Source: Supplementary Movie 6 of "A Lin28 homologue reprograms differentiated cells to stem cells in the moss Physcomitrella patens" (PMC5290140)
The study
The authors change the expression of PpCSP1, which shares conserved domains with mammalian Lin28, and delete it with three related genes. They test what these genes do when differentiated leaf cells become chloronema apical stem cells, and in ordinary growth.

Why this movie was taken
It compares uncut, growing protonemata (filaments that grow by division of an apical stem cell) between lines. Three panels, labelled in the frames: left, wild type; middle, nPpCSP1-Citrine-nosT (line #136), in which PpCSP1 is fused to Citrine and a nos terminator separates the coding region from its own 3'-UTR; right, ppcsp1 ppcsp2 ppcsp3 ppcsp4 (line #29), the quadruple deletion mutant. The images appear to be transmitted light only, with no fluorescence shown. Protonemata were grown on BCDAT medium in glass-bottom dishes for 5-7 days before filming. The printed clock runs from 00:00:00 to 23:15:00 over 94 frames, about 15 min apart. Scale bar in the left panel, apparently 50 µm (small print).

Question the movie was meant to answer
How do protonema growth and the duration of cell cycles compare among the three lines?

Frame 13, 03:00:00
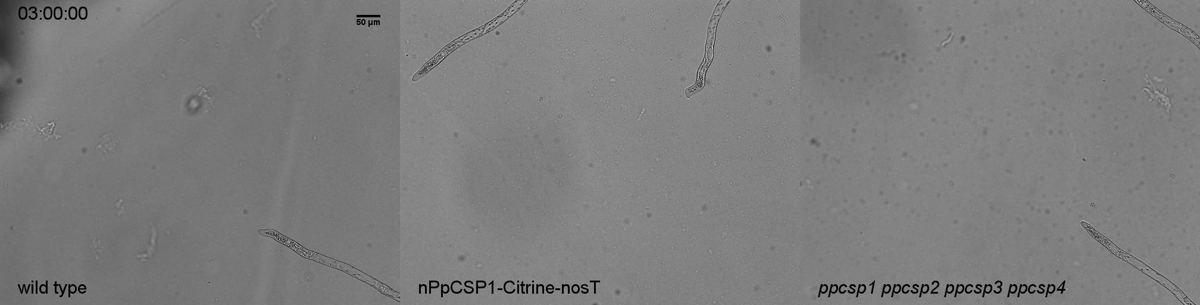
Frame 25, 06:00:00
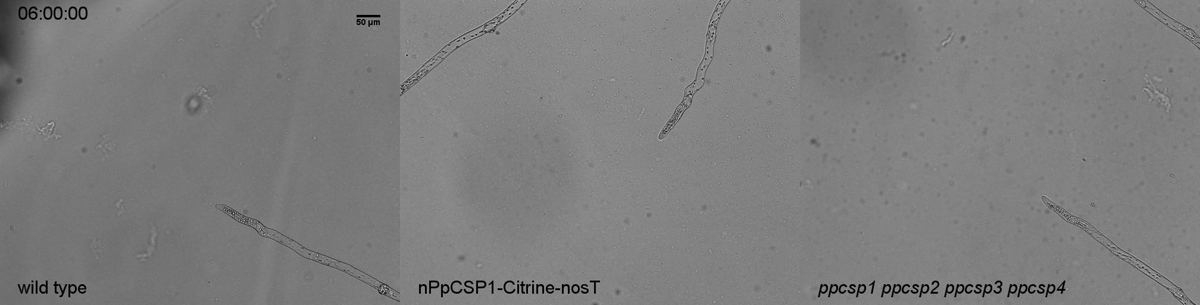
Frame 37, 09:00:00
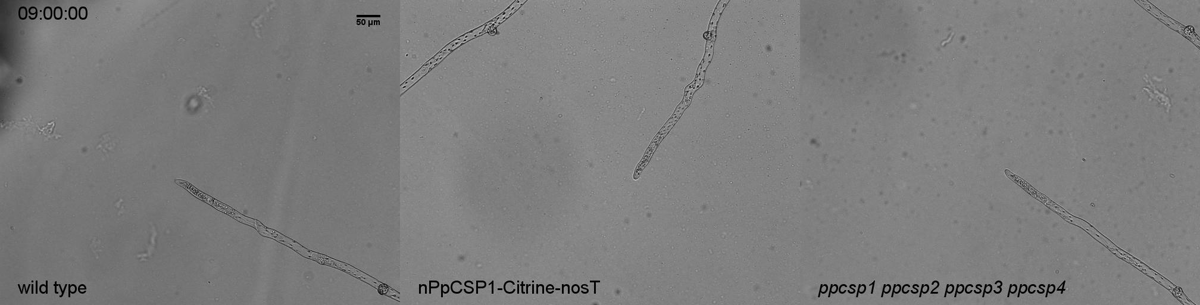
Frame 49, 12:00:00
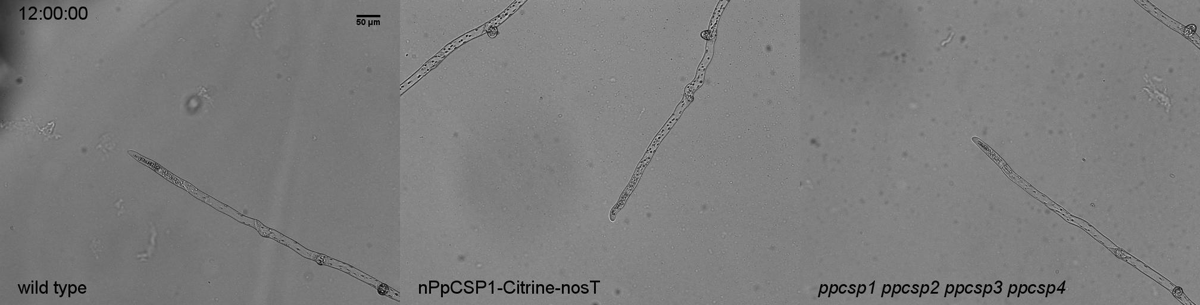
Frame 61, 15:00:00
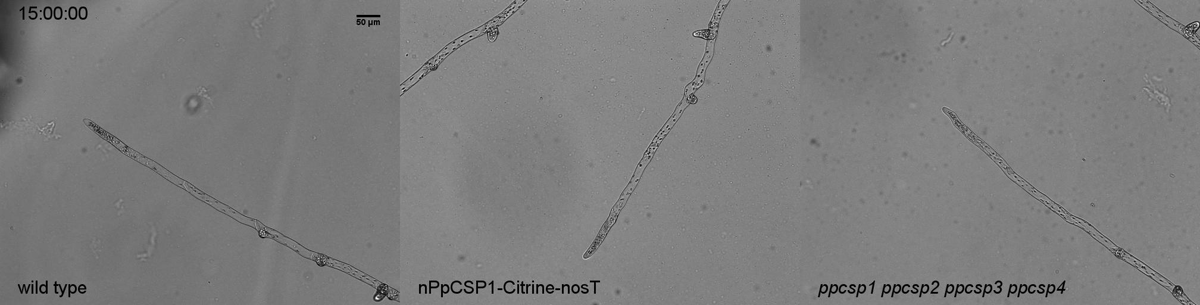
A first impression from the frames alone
Delay from apical mitosis to a visible side-branch initial may follow PpCSP1 dose: shortest in PpCSP1-Citrine, longest in the quadruple mutant. Seen: pairing each clear zone with the initial that later appears at its site gives about 5.5-6 h for four PpCSP1-Citrine cells (mitoses near 01:15, 06:00, 10:30, 14:30; initials near 07:00, 11:45, 16:30, 19:45). Wild type gives about 8, 7, 6.5 and 5 h, and the mutant about 8, 8, 7 and 5 h. For initials appearing around 11-17 h the order is PpCSP1-Citrine, wild type, mutant; by about 20 h wild type has caught up. Established: a side-branch initial is a new apical stem cell made from a subapical cell, and the study asks about this kind of fate change. Inference: PpCSP1 may advance stem-cell acquisition during ordinary branching without altering growth or cell cycle. There is one filament per line, onsets are judged by eye, and initials facing the viewer are detected late.

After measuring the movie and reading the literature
PpCSP1 effect on side-branch timing remains undecided
In a moss line with extra PpCSP1, 5 of 6 cells began a side branch within 6 hours of their birth, against 3 of 8 cells with normal PpCSP1 and 1 of 5 without the four genes, but these cells come from only two filaments per group, overlap widely, and do not show that PpCSP1 is the cause.

In moss filaments the tip cell divides, and hours later the cell left behind grows a bump near its front wall: a side-branch initial, a new stem cell. The first reader proposed that this wait follows PpCSP1 level.

The evidence cannot settle it. There are two filaments of the line with raised PpCSP1 (nosT), one of wild type and two of the quadruple mutant, and scoring was not blind.

The reader's timings for the three followed filaments largely hold. nosT cells wait 5.4, 5.4, 5.2 and 5.2 h; wild type 7.6, 6.6, 6.6 and 5.3 h; mutant 8.1, 8.1, 6.4 and 5.1 h. Second filaments, which the reader did not use, add nosT cells at about 5.2 and 8.1 h and a mutant cell at about 6.2 h. A software detector puts the slow nosT cell at 5.75-7.25 h.

Supplementary Movie 3 shows a filament whose PpCSP1 keeps its own 3'-UTR; the paper finds its transcript level not drastically different from wild type. Its four cells wait 5.75, 7.0, 8.4 and 5.5 h. This cuts both ways: one filament covers nearly the whole spread, yet its mean resembles wild type and not nosT. It was also filmed separately and divides more slowly, so it is not a matched control.

Counting cells under 6 h by eye gives 5 of 6 for nosT, 3 of 8 for native-level PpCSP1 and 1 of 5 for the mutant. nosT against native level gives p = 0.060 by eye and 0.069-0.137 by detector. The ordered trend over all Movie 6 filaments gives 0.075 by eye but 0.017-0.049 by detector. All these values treat cells of one filament as independent and so look stronger than they are. Mutant and native level do not differ (p = 0.83-1.0), so the longest-in-mutant half of the proposal has no support beyond two early cells.

I favour variation between cells and filaments, about 65%, and give about 25% to raised PpCSP1 shortening the wait. The second is not far-fetched: in cut leaves, nosT makes more cells protrude and the mutant protrudes late. What causes the variation is untested, as is Citrine level in these cells.

The paper plots cell-cycle length but not branch timing. The nearest opened study finds more side branches after light induction when PHK1 and PHK2 are lost. I found no report on PpCSP1 and this delay. Many filaments per line, scored blind, with independent lines, would decide.

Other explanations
1. Raised PpCSP1 shortens the delay (about 25%). For: counts above; transcripts about 10-fold wild type; nosT leaves make more protruding non-edge cells (Fig. 4b). Against: one slow nosT cell, two filaments, p = 0.060-0.137 against native-level cells.

2. Full dose order, with loss of the genes also lengthening the delay (about 8%, within rival 1). For: mutant leaf cells protrude late, few at 36 h and most by 48 h (Fig. 5c); first two mutant cells at 8.1 h. Against: native vs mutant p = 0.83-1.0; last mutant cell 5.1 h; second mutant filament 6.2 h.

3. Viewing angle or darker chloroplasts bias scoring (about 5% as whole cause). For: several wild-type and mutant domes face the camera. The detector, which does not need a profile, narrows the gaps. Against: it keeps nosT lowest on average.

4. Filament maturity: oblique walls in wild type, more chloroplasts in nosT. Could underlie the best explanation; confounded with genotype.

5. Wrong pairing (about 1%): each site was followed continuously.

6. Cell-cycle length: mitosis intervals 4.1-5.1 h in Movie 6; the paper finds about 270 min in all lines, n > 40. Movie 3 runs slower (5.2-5.55 h), so it is not a matched control.

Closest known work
PMC6137987 (opened, branching results read in full): phk1 phk2 moss mutants form more caulonema side branches within six cells of the tip after 2 days of inducing light (27-44 filaments). Same trait class; different genes, a light shift, and a count at one time instead of delay from each cell's own mitosis.

PMC5290140 (source, opened): same lines and protein; PpCSP1 level changes when and which cut-leaf cells protrude, and it marks side-branch initials. Left as new: delay in uncut filaments.

PMC4049778 (opened, passages): higher branching without strigolactone attributed to more cell divisions; division timing is not changed here.

Not opened, search listings only: PMC9303531, PMC12316476. Searches found no report of PpCSP1 and branch delay. What remains new is an unproven hint.

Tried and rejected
My first draft called the finding not real and Movie 3 decisive. The detector run on all filaments and Movie 3 did not bear that out: the detector trend is stronger than the eye trend, and Movie 3's mean fits native dose. Both statements are withdrawn. Trend p-values of 0.0035-0.013 in a check at three settings are biased because the short last mutant cell is missing; those in a check include it. Chloroplast-texture kymographs were too noisy for onset in nosT. Mitosis was scored by eye only. The oldest site in the followed wild-type and mutant filaments was left out (mitosis before the movie). Second initials on the same cell were not timed.

